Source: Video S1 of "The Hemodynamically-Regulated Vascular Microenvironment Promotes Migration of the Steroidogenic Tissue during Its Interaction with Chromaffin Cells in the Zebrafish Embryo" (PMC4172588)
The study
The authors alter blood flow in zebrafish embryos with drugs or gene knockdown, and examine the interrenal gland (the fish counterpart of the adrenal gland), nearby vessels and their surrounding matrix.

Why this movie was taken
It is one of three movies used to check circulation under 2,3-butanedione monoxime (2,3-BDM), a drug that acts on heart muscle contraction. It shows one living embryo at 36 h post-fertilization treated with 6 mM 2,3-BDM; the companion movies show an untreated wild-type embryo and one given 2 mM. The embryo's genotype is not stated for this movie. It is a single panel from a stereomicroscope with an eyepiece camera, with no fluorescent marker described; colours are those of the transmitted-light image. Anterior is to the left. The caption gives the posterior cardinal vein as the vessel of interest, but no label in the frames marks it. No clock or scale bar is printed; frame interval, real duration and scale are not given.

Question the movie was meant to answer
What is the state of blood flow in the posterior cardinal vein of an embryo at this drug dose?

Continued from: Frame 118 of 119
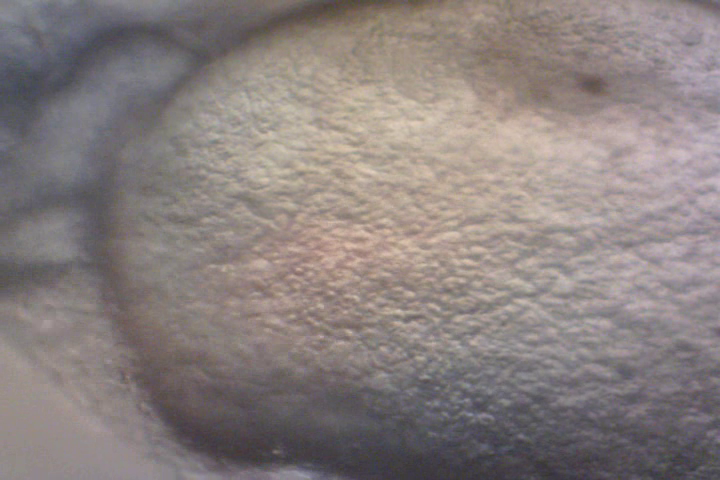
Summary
The embryonic heart normally drives blood through the aorta to the trunk, and the cardinal veins return it across the yolk to the heart. 2,3-BDM inhibits myosin ATPase, lowering contractile force and so the pressure and wall shear in these vessels. The real duration is unknown, so times are frame numbers; about half the frames repeat the previous image.

Frames 1 to 7 hold one image. From frame 8 to 118, tissue just anterior to the yolk, probably heart or inflow wall, moved repeatedly. The yolk surface behind it was drawn toward the heart (for example at 20, 34, 56, 64, 86, 102 and 112) and sprang back (22, 36, 50, 66, 90, 104 and 118), by about a quarter of a surface grain, most strongly beside the heart and hardly at all posteriorly. No rate or systolic phase could be assigned.

Beneath this rocking, grain in a band descending from the trunk over the yolk, probably blood in the common cardinal vein, crept ventrally while the yolk on either side stayed put. The heart probably still contracts, but too weakly for effective circulation.

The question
Venous return at 6 mM is reduced to a barely detectable creep, with cells mostly rocked to and fro by a weak beat. In the 2 mM movie a stream follows a similar course, and its features advance about ten times faster per frame; in the untreated movie the grain over the yolk changes almost completely between successive images in places. If all three were filmed at the same frame rate, flow falls with dose. The movie therefore does not show complete cardiac arrest or strictly zero flow. Other work reported blood flow abolished in all embryos at 6 mM or higher (PMC406391); a slow creep like this one could be scored as no flow by eye. The vessel seen is probably the common cardinal vein, downstream of the posterior cardinal vein, so flow in the latter is inferred.

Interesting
First, the heart moves without effective output. Each pull and recoil is nearly reversible, so residual myosin cycling may fall below the force needed for ejection, or blood may slosh back through the inflow. Confidence is high for motion, low for mechanism. High-speed imaging of labelled myocardium and gata1-labelled erythrocytes, across doses, would test it.

Second, the yolk outside the stream rocks more here than in the 2 mM or untreated embryo, although the heart should be weaker. Blood held in a wide, compliant vein may transmit each stroke backward, or this embryo may simply press its heart against the yolk. Confidence is low. Imaging labelled vein wall and erythrocytes together would separate the two.

Third, the reddish patch is not good evidence of stalled blood. A patch lies in nearly the same part of the image in all three movies and is redder in the untreated embryo, where blood flows. It could be blood beneath the light, uneven lighting, or both; haemoglobin staining or rotating the embryo would tell. Because 2,3-BDM also inhibits other myosins, tnnt2a knockdown, which stops the heartbeat independently of the drug, remains the useful comparison when attributing interrenal changes to flow.

